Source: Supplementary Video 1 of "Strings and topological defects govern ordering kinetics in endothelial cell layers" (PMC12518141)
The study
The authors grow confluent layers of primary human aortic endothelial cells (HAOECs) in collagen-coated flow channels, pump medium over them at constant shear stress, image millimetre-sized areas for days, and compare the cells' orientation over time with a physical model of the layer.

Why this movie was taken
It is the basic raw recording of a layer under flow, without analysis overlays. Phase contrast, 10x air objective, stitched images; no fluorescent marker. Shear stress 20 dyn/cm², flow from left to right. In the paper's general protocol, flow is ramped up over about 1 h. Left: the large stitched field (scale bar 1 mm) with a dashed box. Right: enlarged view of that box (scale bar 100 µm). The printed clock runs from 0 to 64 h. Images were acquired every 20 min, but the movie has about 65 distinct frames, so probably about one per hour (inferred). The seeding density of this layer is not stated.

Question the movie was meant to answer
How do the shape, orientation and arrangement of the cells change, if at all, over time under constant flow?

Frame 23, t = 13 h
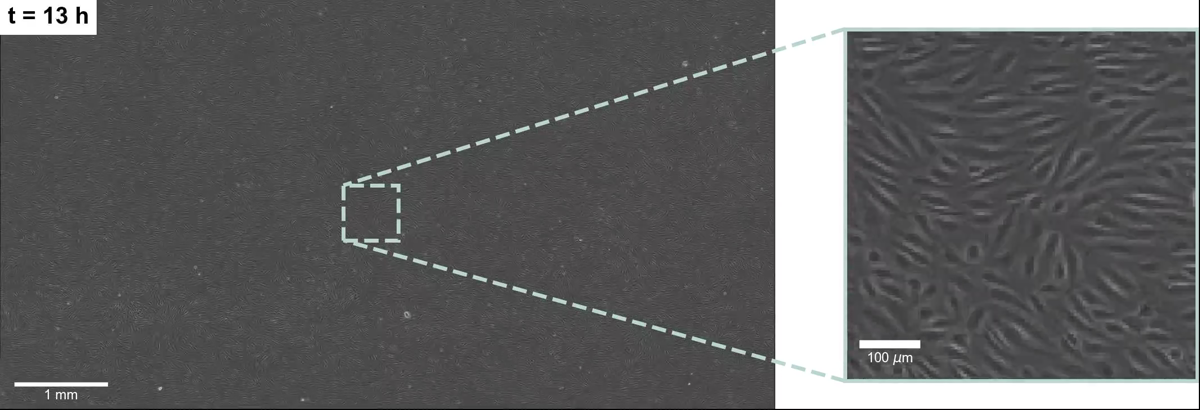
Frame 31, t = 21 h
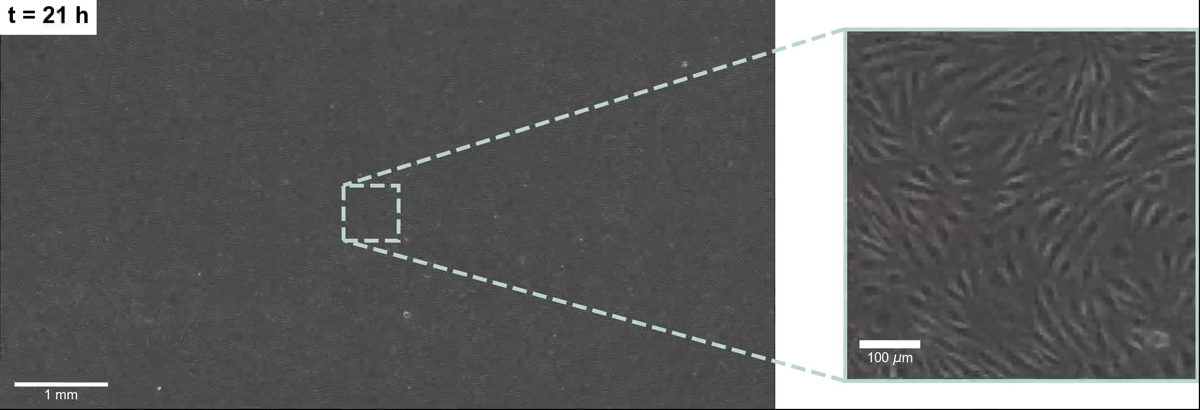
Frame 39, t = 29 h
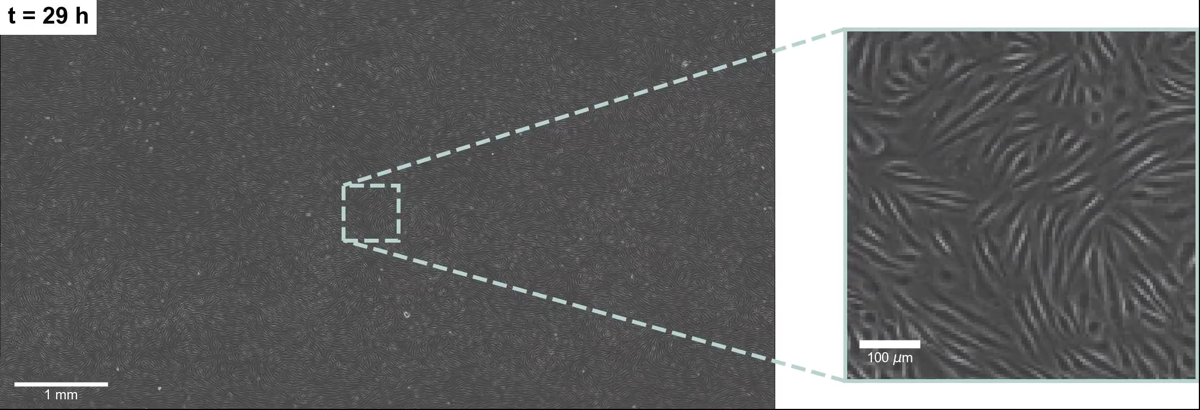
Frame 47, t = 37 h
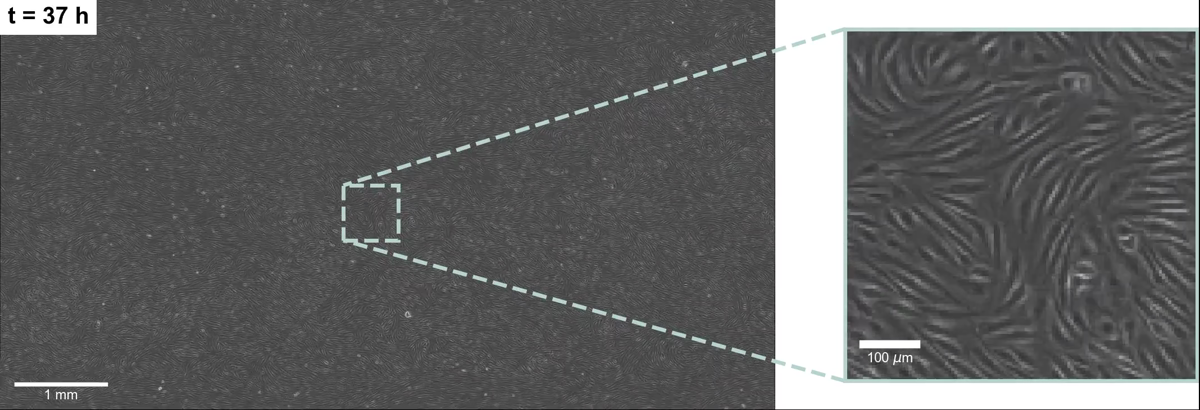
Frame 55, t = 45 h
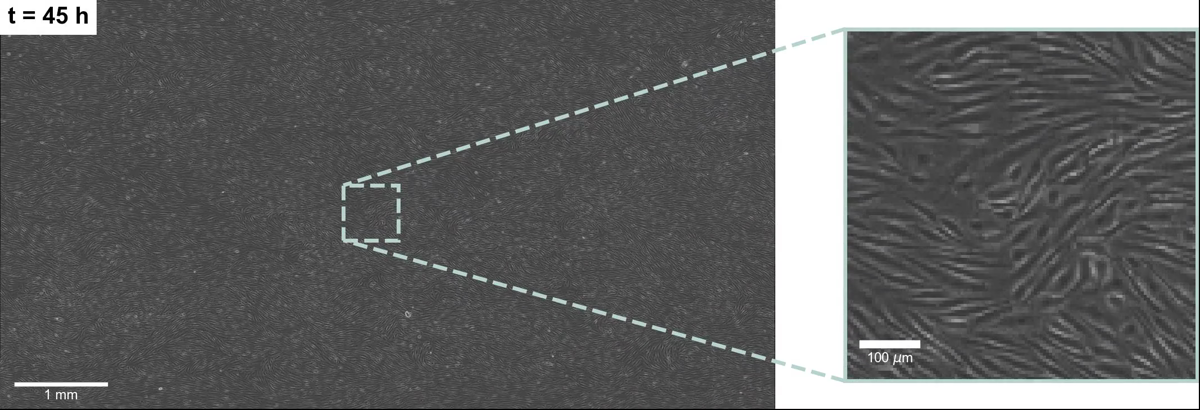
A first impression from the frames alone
Early alignment with flow is lost under constant shear, then rebuilt more strongly. Frames: spindles lean toward flow by 2-6 h. The downstream rows still lie near the flow axis at 14 h, but by 18-21 h short, steep or oblique cells replace them. By 26-29 h the region has no dominant direction, and flow alignment returns from about 40-45 h. A simple steady bias from shear predicts a monotonic approach. The authors' orientation map, cited in the summary, has a milder layer-wide defect rebound peaking near 22 h, so this is not only a local accident. Inference: the layer may first align by a quick cytoskeletal response, pass through a softened or more active phase (adhesion turnover, proliferation, a slow transcriptional programme), and then align again by a second mechanism. A pump interruption or medium change near 13-20 h is the dull alternative.

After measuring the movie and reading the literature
Vessel cells align, lose alignment, then realign
Under steady flow, one sheet of artery lining cells lined up with the flow, lost part of that order for about a day, and then lined up more strongly; this is real, but it is the paper's own main result (6 of 9 experiments), and the small box shown in close-up exaggerates it.

What could not be tested comes first. There is one raw layer, no control movie, no pump log and no measurement of cell forces. The event can be checked; its cause cannot.

Endothelial cells are expected to turn steadily towards the flow. In this layer they do not. In the enlarged view, spindles lie near the flow axis by 2-10 h, give way to steep and oblique patches by 18-28 h, and lie almost along the flow by 52 h. Nematic order along the flow in the box goes from 0.40 to about 0.6, down to about zero at 26-28 h, and up to 0.92. Smoothing scale and removal of compression-prone directions do not change this. Local coherence stays high, so neighbouring patches disagree while each remains ordered.

The layer does the same more mildly. From the authors' orientation colours, order peaks at 0.68 at 7 h, falls to 0.48 at 26 h and ends at 0.84. Of 66 box-sized tiles, 68% lose more than 0.1 and 12% lose nothing; none loses as much as the displayed box. 'No dominant direction' is therefore true of the box, not the layer, and the rows called downstream are the lower rows.

The finding is not new. It is the paper's central claim, plotted in Fig. 1i and reported in six of nine experiments, with three monotonic. Shared timing in six experiments makes a pump fault or medium change unlikely, though no log is given.

The first reader's mechanism is only partly supported. Cells become rounder again in the middle phase, which fits a passing change of cell state, and two-wave integrin signalling is known, though earlier and weak on collagen. Growth in cell number is small, and motion does not increase. The paper instead proposes a contest between flow alignment and cell-generated stress. Its simulations reproduce the curve, but stress was not measured, and its density argument is not clean: the plotted layer with a shape rebound has about 440-515 cells per mm2, inside the class called low elsewhere. The cause stays inferred.

Two side notes remain. Motion, in uncalibrated overlay colours of this one layer, is lowest near 28 h, but its link with order is weak and fails at the start and end. One plotted layer in Extended Data Fig. 1f swings to order of about -0.6 at 15 h and recovers; random break-up should stop near zero, so some layers may briefly prefer to lie across the flow. This is inference from one curve. Both are minor beside a published result, so I score it low.

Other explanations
1. The first reader's account: quick cytoskeletal alignment, a softened or more active phase (adhesion turnover, proliferation, transcription), then a second alignment mechanism. For: cell shape itself rebounds (ellipticity, 1 = circle, about 0.29 near 10 h, 0.33 near 20 h, 0.16 at the end); integrin and JNK2 activation under flow come in two waves. Against: density rises only about 440 to 515 per mm2; no sign of more motion; the JNK peaks at 0.5 and 6 h precede the loss, and JNK activity is low on collagen, the coating here. Untested by perturbation. About 0.25.
2. A transient change in the sign of the flow response. For: 1 plotted layer (ED Fig. 1f) goes to S about -0.6 at 15 h and back to 0.7 at 37 h; HUVECs choose parallel or perpendicular order by shear level (PMC9165505). Against: this layer never falls below 0.48, and Fig. 1i and Fig. 2g stay positive. About 0.15.
3. Pump interruption or medium change. Against: six experiments with phase II from 10±2 to 29±5 h. For: no log; when flow was stopped in a partly ordered layer, order fell 0.7 to 0.4 in 33 h, about as slowly as the layer here, so the rate does not exclude it. About 0.07.
4. Imaging artefact or local accident. Against: filter tests and layer-wide map. For: the box is more extreme than all 66 tiles, so the size of its loss is local. About 0.03 for the event itself.

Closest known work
Nearest, PMC12518141 (source, opened): same movie, same finding, with replicates. Nothing of the main finding is left as new. 
PMC9165505 (opened, passages): HUVEC layers at 1.4 or 8 Pa reach parallel or perpendicular order, with transient peaks of traction and junctional stress; liquid-crystal model. Same: nematic framing, transient mechanical phase. Differs: orientation set by shear level; no loss and regain at constant shear in the passages read. 
PMC3164210 (opened, passages): two-wave JNK2 and integrin activation at 12 dyn/cm2, needed for alignment. Differs: signalling within 24 h; no loss of alignment in the passages read. 
PMC7005002, PMC13731646, PMC3446919 (search results only): perpendicular lymphatic cells in shear gradients, slower migration in shear gradients, three-phase cytoskeletal stress over minutes; different conditions. 
Left as possibly new: only the uncalibrated slowing in one layer described under novel_case.

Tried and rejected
Hour-to-hour block matching in the box gave displacement falling from about 7 px to 2-3 px, but early correlations are only 0.31-0.34 with a 12 px search limit, so early values are mostly noise and are not used. The stage-drift test mostly picked the printed dashed line. Blob counts in the box (182, 218, 256 at frames 10, 41, 74) follow texture as well as cells, so density was not measured; taken at face value they would show more growth than the authors' 10%. Searches for an earlier report of transient loss of alignment at constant shear found none beyond the source; this covers open titles and abstracts only.

